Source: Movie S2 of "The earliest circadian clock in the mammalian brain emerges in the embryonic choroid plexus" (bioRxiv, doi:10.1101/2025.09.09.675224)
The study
The authors culture brain or head slices and isolated tissues from mouse embryos of different ages, record light from circadian clock reporters for days, and ask when and where daily rhythms can be detected during development.

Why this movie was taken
It is one of a series of slices at different embryonic ages. It shows a sagittal head slice (300 µm thick) from an embryonic day 13.5 mouse heterozygous for PER2::LUC, a fusion of the clock protein PER2 with luciferase. The slice is kept on a culture membrane with luciferin at about 37 °C, with no drug treatment described. Single greyscale panel: brighter means more bioluminescence, reporting PER2 abundance. Regions the authors examine include the putative hypothalamus/suprachiasmatic nucleus region (ventral) and the fourth ventricle choroid plexus (posterior); neither is labelled in the frames. Methods give one image per hour (60 min exposure, 4x objective); the printed clock runs from 1 to 188 h. Scale bar 500 µm.

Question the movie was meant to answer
Does the PER2::LUC signal change over time in any part of the slice, is any change rhythmic with a period near 24 h, and where?

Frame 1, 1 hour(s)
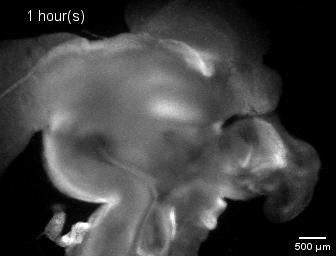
The system is an E13.5 mouse head kept alive as a sagittal slice, cut off from maternal timing signals, so any daily rhythm that follows must come from its own cells. In mature clock cells, CLOCK and BMAL1 switch on *Per2*. PER2 protein then builds up over hours, joins CRY in repressing that drive, and is phosphorylated and degraded, so the cycle restarts about once a day. Here luciferase rides on PER2, so light follows the protein's abundance, although cell density, tissue thickness and luciferin supply also affect it. At this age the brain is still making neurons, including those of the suprachiasmatic nucleus, and the recording asks which regions already run this loop and whether their cells keep time together.

At 1 h PER2::LUC is already present across brain and face, but unevenly. The hindbrain glows most along its surface facing the fourth ventricle, where progenitors are densely packed, while the deeper wall is dimmer. Bright, folded tissue across the ventricular space is probably fourth ventricle choroid plexus. Other strong patches lie deep in the forebrain and in the face; I cannot assign the hypothalamic region confidently. One hour-long exposure shows expression, not rhythm: a bright tissue may be near a PER2 peak or simply express it steadily.

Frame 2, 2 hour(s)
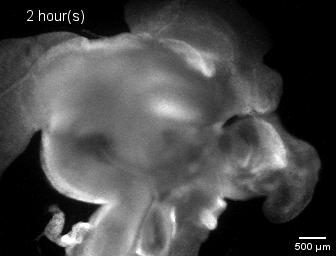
The slice is settling into culture, and most of it brightens within the hour while the same regions stay prominent. PER2::LUC rises most in the brainstem below the hindbrain bulge, by about 30%, and by about 10–25% along the hindbrain's ventricular surface, in the midbrain, the front of the forebrain and the snout. The deep forebrain patch hardly changes, and the plexus core is too near the top of the recorded range to judge. Handling and fresh medium can induce *Per2* in other cultures, but luciferin entry and recovery from cutting would also raise light quickly, and an hour is short for so much new protein.

The tissue also relaxes. The hindbrain wall has eased slightly outward toward the ventricular space, and the fine line running through its deeper tissue has largely faded, probably a crease or surface strand flattening as the cut tissue settles onto the membrane. That flattening could account for part of the change. A shared rise in the first hours is a response to culture or a supply effect until it repeats; it is not yet a rhythm.

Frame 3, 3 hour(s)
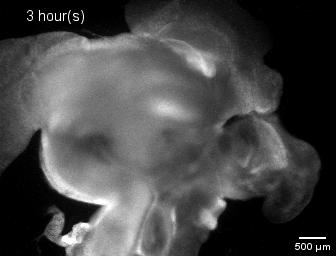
PER2::LUC is beginning to change in opposite directions in different regions. The crescent of tissue in the face loses about a quarter of its light within the hour, and the snout tip and the small lobes below the face dim with it, while keeping almost the same outline, so a shift of the slice probably doesn't explain it. The hindbrain does the reverse: its ventricular surface still brightens, and the brainstem below the bulge gains nearly a fifth. The deep forebrain patch slips a little. The curled outer strand of the probable choroid plexus also dims, while its core is too near the top of the recorded range to judge. A uniform change in luciferin or exposure would have moved all regions together.

In the face, PER2 may be breaking down faster than it is being replaced. With a lifetime of a few hours, such a loss is plausible if synthesis has dropped, perhaps as a pulse induced by slicing and fresh medium wears off there first. A falling clock phase, local luciferin or oxygen supply, or cell stress at the cut surface could look the same. One fall without a later recovery is not yet a rhythm.

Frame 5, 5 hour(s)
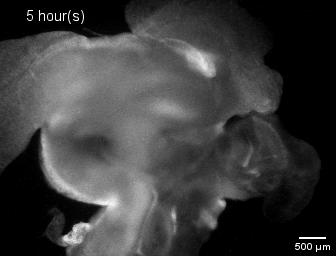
PER2::LUC keeps falling in the face, and the decline now reaches the hindbrain and choroid plexus. The facial crescent halves between 3 and 5 h, and the snout tip and small lobes below the face dim with it. Loss this steep would need PER2 synthesis to drop sharply while existing protein is degraded; failing oxygen, ATP or luciferin supply could add to it. Two thin strands inside the face stay distinct, so nearby cells, perhaps an epithelium, differ from the surrounding tissue.

The hindbrain's ventricular surface, still rising at 3 h, turns downward at 4 h and by 5 h has lost about a sixth of its light; the brainstem below it loses nearly a quarter, and the deep forebrain patch dims similarly. In the probable choroid plexus the curled outer strand halves, and the folded core, though still the brightest part, also falls by at least a sixth. The bright dorsal forebrain strip alone holds. The hindbrain thus follows the face by one or two hours. A waning culture-induced pulse or a falling clock phase both remain possible; only recovery could support rhythm.

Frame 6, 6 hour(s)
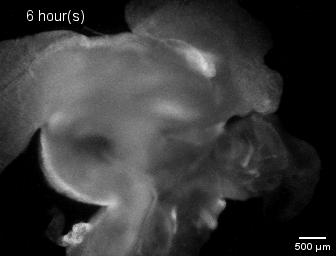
PER2::LUC is now falling in nearly every region, including the core of the probable choroid plexus. The hindbrain's progenitor-rich ventricular surface stays continuous and keeps its shape but dims by about another eighth in the hour, most clearly at its lower corner, where the strongest spot loses about a fifth. Unchanged tissue shape argues against movement or cell loss, so these cells probably now make less PER2 than they degrade.

The folded plexus core loses about a tenth, close to the hindbrain's rate, and still looks bright only because it started higher; its outer strand falls faster and sinks toward background with the snout tip. The dorsal forebrain strip begins to slip as well. The deep forebrain patch is the exception: after its earlier drop it almost levels. With face, plexus, hindbrain and dorsal strip starting to fall at different hours, a single loss of light across the slice is unlikely. A spreading decline still fits a waning culture-induced pulse as well as a falling clock phase.

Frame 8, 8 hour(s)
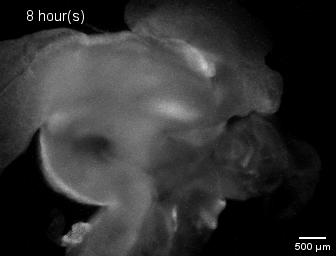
PER2::LUC keeps falling across most of the slice, at roughly a tenth per hour. The folded core of the probable choroid plexus dims by about a quarter from 6 to 8 h while keeping its lobed outline. The hindbrain's ventricular surface, the adjoining brainstem, the dorsal forebrain strip and the strands inside the face decline too, probably as degradation outpaces new PER2 synthesis.

The deep forebrain patch does the opposite: after dimming to about 6 h it brightens by several percent and lengthens. A slice-wide loss of luciferin or light collection cannot explain that rise. Its cells may be making more PER2, perhaps at a different clock phase, although tissue flattening could bring more glowing cells into view; the fine paired line along the brainstem's front edge is smoothing out as well. I still cannot say whether the patch is hypothalamic, and a single rise is not yet a rhythm.

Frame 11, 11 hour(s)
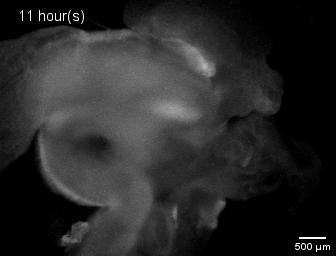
PER2::LUC keeps falling across most of the slice, and fastest in the probable choroid plexus, which loses about a third of its light from 8 to 11 h with its lobed outline largely kept. The hindbrain's ventricular surface loses about a quarter along its whole length while staying continuous, and the wall behind it about a fifth. The snout sinks close to background. Degradation probably still outpaces synthesis, and with less PER2 left, the absolute loss each hour is smaller than at 4 to 6 h even though the fractional loss is similar.

The deep forebrain patch does not extend its rise: it holds to about 9 h, then looks slightly dimmer and more diffuse by 11 h. That weakens the case for a sustained, opposite-phase increase. It and the dorsal forebrain strip still outlast the face, so PER2 turnover or clock phase may differ between regions, though thicker or denser tissue could also keep them brighter. No region has clearly turned upward, so a waning culture-induced pulse and a falling clock phase remain indistinguishable.

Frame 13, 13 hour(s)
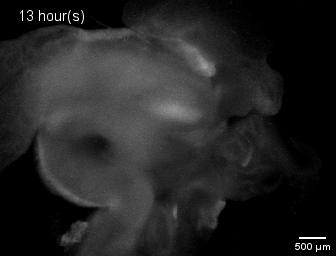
PER2::LUC continues to fall in the hindbrain and choroid plexus but has nearly stopped falling in the face. The hindbrain wall, its ventricular surface and the probable plexus each lose close to a fifth from 11 to 13 h. The deep forebrain patch and dorsal forebrain strip lose only about a tenth and still stand out, so their cells probably keep more PER2 than their neighbours rather than running at an opposite phase. The face loses very little, and the thin strands inside it are steady or slightly brighter.

A failing luciferin or ATP supply should have dimmed the face too, so falling PER2 is the likelier cause in the brain. The face fell first and is levelling first, as either an earlier clock trough or a pulse decaying to baseline would predict. The hindbrain's ventricular edge also shifts slightly outward as a continuous band, probably tissue spreading on the membrane, which could thin the slice and contribute a little dimming.

No region has clearly turned upward. In a mature clock PER2 falls for roughly half a day, so a working loop should show recovery within the next several hours; a spent culture-induced pulse need not.

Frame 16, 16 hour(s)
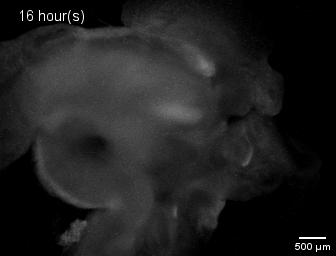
PER2::LUC has bottomed out in the probable choroid plexus and turned upward in the face, while most of the brain keeps falling. The plexus reaches its low at about 15 h and is fractionally brighter at 16 h, now standing out more from the neighbouring brainstem. The face gains about a tenth from its low near 13 h, and the curved strand inside it becomes longer and clearer. The hindbrain wall, midbrain and brainstem darken hour by hour, the dorsal forebrain strip loses much of its upper length, and the deep forebrain patch loses nearly a fifth, so degradation probably still exceeds synthesis there.

Opposite directions in neighbouring tissues argue against a shared luciferin or ATP failure. The face fell first and now recovers first, as an earlier clock trough would predict, but its gain is small and the strand could also be moving into focus. The hindbrain's ventricular edge is still creeping outward and becoming fuzzier, so spreading probably contributes to its dimming. Rhythm needs this upturn to be sustained and then repeated.

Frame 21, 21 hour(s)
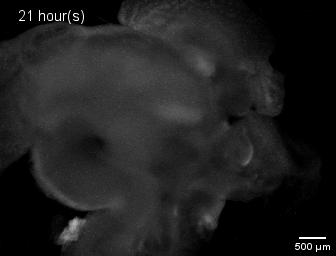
The probable choroid plexus turns clearly upward: its PER2::LUC rises hour by hour from its 15 h low, nearly doubles by 21 h and becomes the brightest structure in the slice. New PER2 synthesis there now probably exceeds degradation, as expected if CLOCK–BMAL1 drive returns once PER2–CRY repression eases. A culture-induced pulse settling to a flat baseline no longer explains this tissue by itself. The plexus also looks slightly more compact, which could concentrate its light, but its total light rises as well.

A small lobe below the face brightens strongly too, by about half, and the rostral lobe of the forebrain, just above the notch that separates brain from face, gains about a quarter, mostly from 19 to 21 h. Meanwhile the dorsal forebrain strip and the deep forebrain patch keep fading and the hindbrain wall flattens toward a low, so better luciferin supply across the slice is unlikely. Those brain regions may lag in phase, or lack a synchronized rhythm. The plexus has now fallen and recovered once; a period needs further cycles.

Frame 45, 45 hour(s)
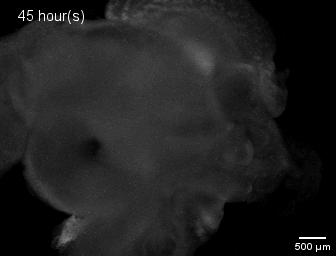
The probable choroid plexus completes a daily-scale cycle. Its PER2::LUC climbs to a peak near 26 h, is still high at 29 h, falls steeply through 33 h to a low near 38–39 h, and is rising clearly again by 45 h. Its previous low was near 15 h, so the troughs lie roughly 24 h apart. This fits PER2–CRY feedback, with enough cells in phase to show a tissue-wide rhythm. Further cycles must test whether it persists.

The dorsal forebrain strip also brightens, by about a fifth, to a peak near 31 h, dims to about 41 h and starts to recover; it may lag the plexus by about five hours, though tissue movement could contribute. The rostral lobe of the forebrain brightens to about 27 h and then fades, and the face and the small lobe below it peak slightly earlier, at about 22–24 h. The deep forebrain patch instead blends into its surroundings by about 33–37 h, through lost expression, desynchrony or flattening. The hindbrain wall recovers only slightly, and its ventricular surface dims and broadens as it spreads toward the plexus, without a clear rhythm.

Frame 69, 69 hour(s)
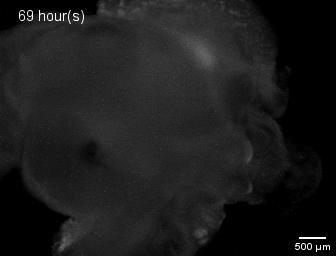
The probable choroid plexus runs through a second daily-scale PER2::LUC cycle. Its signal climbs to a peak near 50 h, falls to a low near 63–64 h, and edges up again by 69 h. The previous peak was near 26 h, so successive peaks and troughs both lie 24–25 h apart. The second peak is only about two-thirds as bright as the first. A single culture-induced pulse cannot explain this repetition. PER2–CRY feedback probably keeps cycling, with enough cells in phase for a tissue-wide rhythm, although the 69 h upturn is small.

The hindbrain wall and its ventricular surface mainly drift dimmer, with no comparable recovery, so the plexus rhythm does not reflect slice-wide luciferin or temperature changes. Those brain cells may lack a strong rhythm or be out of phase with one another. The dorsal forebrain strip rises a second time, by less than a tenth, to about 53 h and then fades modestly; coming about 22 h after its first peak, this is weak evidence for a damped cycle. In the face, curved edges sharpen and a rounded lobe emerges below, probably tissue reshaping rather than clock output.

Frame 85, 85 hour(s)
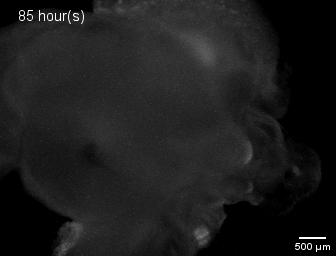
The probable choroid plexus passes through a third daily PER2::LUC peak. Its signal strengthens from 69 to about 75–76 h, confirming the small upturn, then fades to about 81 h. The earlier peaks came near 26 and 50 h, so the spacing remains close to 25 h, and each peak is lower than the last. Renewed CLOCK–BMAL1 drive followed by PER2–CRY repression and PER2 degradation would explain this, with enough cells still sharing a phase. The plexus also changes shape against the hindbrain wall, which could alter local brightness but would not readily produce daily timing.

From 81 h, when the plexus should still be falling, it levels instead, because the whole slice gains about 4% in a single hour at 82–83 h. Hindbrain, forebrain and face share that step, so it probably reflects temperature, luciferin or light collection rather than clocks. The rounded lobe below the face brightens far more, by about half over this stretch, and a small spot appears near the snout tip from about 80 h; cells there may be producing more PER2, compacting or moving into focus. The dorsal forebrain strip fades to about 81 h without a clear new cycle. The dark hollow in the brain interior becomes shallower, probably as tissue spreads or closes over it.

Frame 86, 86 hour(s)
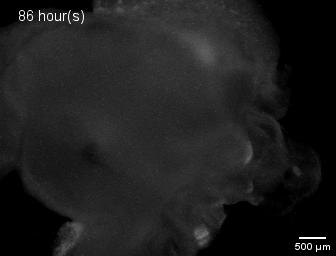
Almost every tissue in the slice brightens together in this one hour, by about 5%. The hindbrain wall, midbrain and brainstem gain 6–7%, and the dorsal forebrain strip, the lobe below the face and the probable choroid plexus gain 3–5%. Tissue outlines hardly change, so movement explains little.

A step this sudden and this widely shared is unlikely to be the clock: PER2 takes several hours to build up, and separate tissues with different phases would not accumulate it in the same hour. A small change in temperature, oxygen or luciferin supply, or in light collection, fits better; firefly luciferase output in cells depends on both luciferin concentration and temperature (PMC5117186). It follows a similar step at 82–83 h, so the slice seems to be receiving repeated outside disturbances, although none is documented.

For the plexus, which should be in its falling phase after the 75–76 h peak, the step masks part of the decline. The spot near the snout tip persists. Nothing here adds a turning point or changes the evidence for a roughly daily rhythm in the plexus.

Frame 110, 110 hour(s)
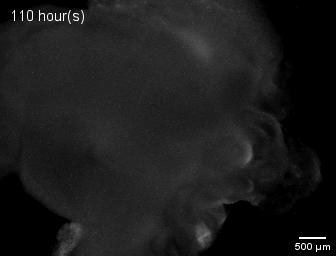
The probable choroid plexus passes through another, much weaker daily PER2::LUC cycle. Its signal sinks to a low around 94–95 h, recovers by about 7% to a peak near 102–103 h, then eases by 110 h. The previous peak came at 75–76 h, so the timing still roughly fits renewed CLOCK–BMAL1 drive followed by PER2–CRY repression. The smaller swing could reflect cells drifting out of phase, weaker cycling in each cell, or less luciferin. The plexus's end also becomes rounder, so reshaping may contribute.

The slice-wide brightening goes on until about 89–90 h and then largely stops, leaving the hindbrain wall nearly level and without a clear cycle. The lobe below the face loses its compact, round form but stays about as bright throughout. The snout spot peaks near 90 h and fades to its surroundings by about 108 h. Neither shows a daily rise and fall, which weakens the idea that they cycle in a different phase. The dorsal forebrain strip declines by about a seventh from 89 to 107 h. The crescent inside the face persists without a clear rhythm.

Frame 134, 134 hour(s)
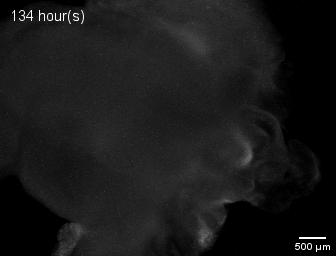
The probable choroid plexus is near the limit of a detectable tissue rhythm. Its PER2::LUC sinks to a low near 118 h, strengthens by only about 5% to a peak near 126 h, then eases by 134 h to below its level a day earlier. That timing fits a fifth peak after 102–103 h. Its cells may still cycle while drifting out of phase, or PER2 or luciferin may be running low.

The dorsal forebrain strip dims by about a fifth from 113 h to a low near 125 h, then partly recovers by 134 h. The plexus is at its peak during that dip, so a slice-wide supply change is unlikely. The strip could hold a weak clock at a different phase, but the lobe below the face falls and partly recovers at nearly the same time, and the face makes a smaller dip near 120 h. Strip and face could therefore share a clock phase, or share a local effect such as tissue movement; one dip proves no rhythm. The crescent inside the face lengthens, probably through remodelling, and the hindbrain wall shows no clear cycle.

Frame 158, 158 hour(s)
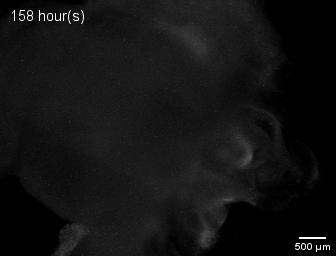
PER2::LUC runs down across nearly the whole slice, and any remaining daily cycling is hard to separate from that decline. Light first steps up by about 5% everywhere at 134–135 h, too sudden and too widely shared for separate clocks, and then falls steadily from about 139 h. By 158 h the hindbrain wall, the snout, the crescent inside the face and the lobe below it are all dimmer than a day earlier. Falling luciferin, ATP or protein synthesis, or cell loss, probably contributes, because the loss is so widely shared while most outlines persist.

The probable choroid plexus declines smoothly through this stretch with no separate rise, so a sixth peak, due near 150 h, cannot be made out. Its cells may still cycle out of phase. Its rounded end also flattens against the hindbrain wall.

The dorsal forebrain strip falls again to a low near 150 h and then barely recovers. That follows its 125 h low by about a day, but the lobe below the face dips and recovers at the same time, and the preceding high was lifted by the shared step. A weak clock in the strip remains possible, not established.

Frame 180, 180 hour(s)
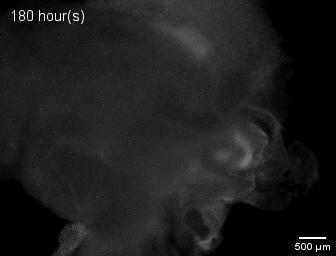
PER2::LUC dims in every region to a shared low at 170–171 h, then rises across the slice. Light jumps by about 10% in the hour to 172 h, climbs on, and accelerates at 176–177 h, so that by 180 h the hindbrain wall and face have roughly doubled and the dorsal forebrain strip nearly so. Many cells are therefore still alive, and cell loss cannot be the main cause of the 158 h decline.

So broad and abrupt a rise is unlikely to be clocks suddenly aligning. Fresh luciferin or medium, or a temperature change, would fit better, and such handling can also induce *Per2*, though none is documented here. New curved edges stand out in the face and a hollow opens in the lobe below, so tissue or focus is shifting too.

The probable choroid plexus joins the rise but gains only about 40%; it may have had less luciferin shortage to relieve, be less inducible, or be in a falling clock phase. The dorsal forebrain strip reaches its low in the same hour as everything else, so this low adds no evidence for a clock there, and its recovery is part of the general rise.

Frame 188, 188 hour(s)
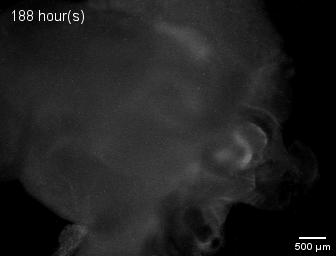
PER2::LUC no longer rises everywhere at once; regions pass their maximum in sequence. The snout and the lobe below the face peak at about 181–182 h, the face, its crescent, the dorsal forebrain strip and the probable choroid plexus at about 183 h, and the brainstem near 185 h. The hindbrain wall and midbrain are still rising slowly or level at 187–188 h. The face also fell before the hindbrain at 3–5 h, so a second induced pulse wearing off fastest in the face is plausible. Slower luciferin entry into deep tissue, or tissue shifting in depth, could also separate these changes.

The plexus and the dorsal forebrain strip both turn down after about 183 h, together with the face. They share that timing with the broader response, so neither decline can be read as a clock phase.

Overall, the clear near-24 h rhythm is in the probable choroid plexus during the first four or five days. The strip's evidence is weaker, the hindbrain wall shows no clear cycle, and the hypothalamic region remains unassigned.

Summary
This isolated E13.5 head slice tests which embryonic cells already run a clock. In mature clock cells, CLOCK–BMAL1 drives *Per2*, and PER2–CRY then represses that drive until PER2 is degraded. PER2::LUC first brightens in most regions, then falls in sequence: the face from 3 h, the hindbrain and choroid plexus from about 4 h, and the dorsal forebrain strip from about 5–6 h. A pulse induced by slicing and fresh medium, now wearing off, probably contributes.

The probable plexus reaches a low near 15 h and nearly doubles by 21 h. It peaks near 26, 50 and 75–76 h and, much more weakly, 102–103 and 126 h, with lows near 38–39, 63–64, 94–95 and 118 h. Its neighbour, the hindbrain wall, mainly fades and spreads. The deep forebrain patch blends into its surroundings by about 33–37 h. The whole slice steps up by about 4–5% within single hours at 83, 86 and 135 h, and roughly doubles from 171 to 180 h. These shared changes show an undocumented outside influence, and the last shows that many cells remain alive.

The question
The movie answers partly. PER2::LUC changes throughout the slice, but only the probable fourth ventricle choroid plexus shows convincing near-24 h cycling. Its first three peaks are strong, and five peaks span about 100 h, a mean spacing near 25 h. The hindbrain wall does not follow, and the shared steps fall at other times, so a slice-wide supply change is unlikely to cause it. An isolated E13.5 plexus from the same series also cycles, about every 25–26 h, so the tissue does not need the brain slice to do so.

The dorsal forebrain strip rises to 31 and 53 h and dips near 125 and 150 h, which suggests, but does not establish, a rhythm. I could not assign the hypothalamus/SCN. No ventral spot here cycles as the SCN does in the series' E15.5 slice, but absence of a visible rhythm does not exclude unsynchronized cellular clocks. Timings come from regional brightness without correction for tissue movement.

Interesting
1. The plexus rhythm weakens over about five days. Many explanted tissues damp as their cells decouple, although plexus from mice with a lesioned SCN loses rhythm within individual cells (PMC11131265); low luciferin can also shrink apparent amplitude (PMC5117186). Confidence is good for the weakening, low for the cause. Single-cell imaging, followed by medium change or dexamethasone, would separate these: restored tissue amplitude with cells already cycling would favour desynchrony.

2. The dorsal forebrain strip lies where the telencephalon meets the diencephalon, so it may be the forebrain choroid plexus or the tissue that forms it. In adults the lateral ventricle plexus has a less robust clock than the fourth ventricle plexus (PMC12185859), which would fit its weak swings. Confidence is low, because its late dips nearly coincide with those of the lobe below the face, and it moves and blurs. Motion-corrected traces, TTR or LMX1A staining and *Bmal1*-null slices would test it.

3. The face loses PER2::LUC before the hindbrain at 3–5 h, and the snout, lobe and face pass their maximum before the hindbrain after the 171–180 h rise. Facial cells may clear induced PER2 faster. Confidence is moderate for the order, low for the mechanism, since luciferin access and focus differ. Comparing decay after cycloheximide with a constitutive luciferase control would help.

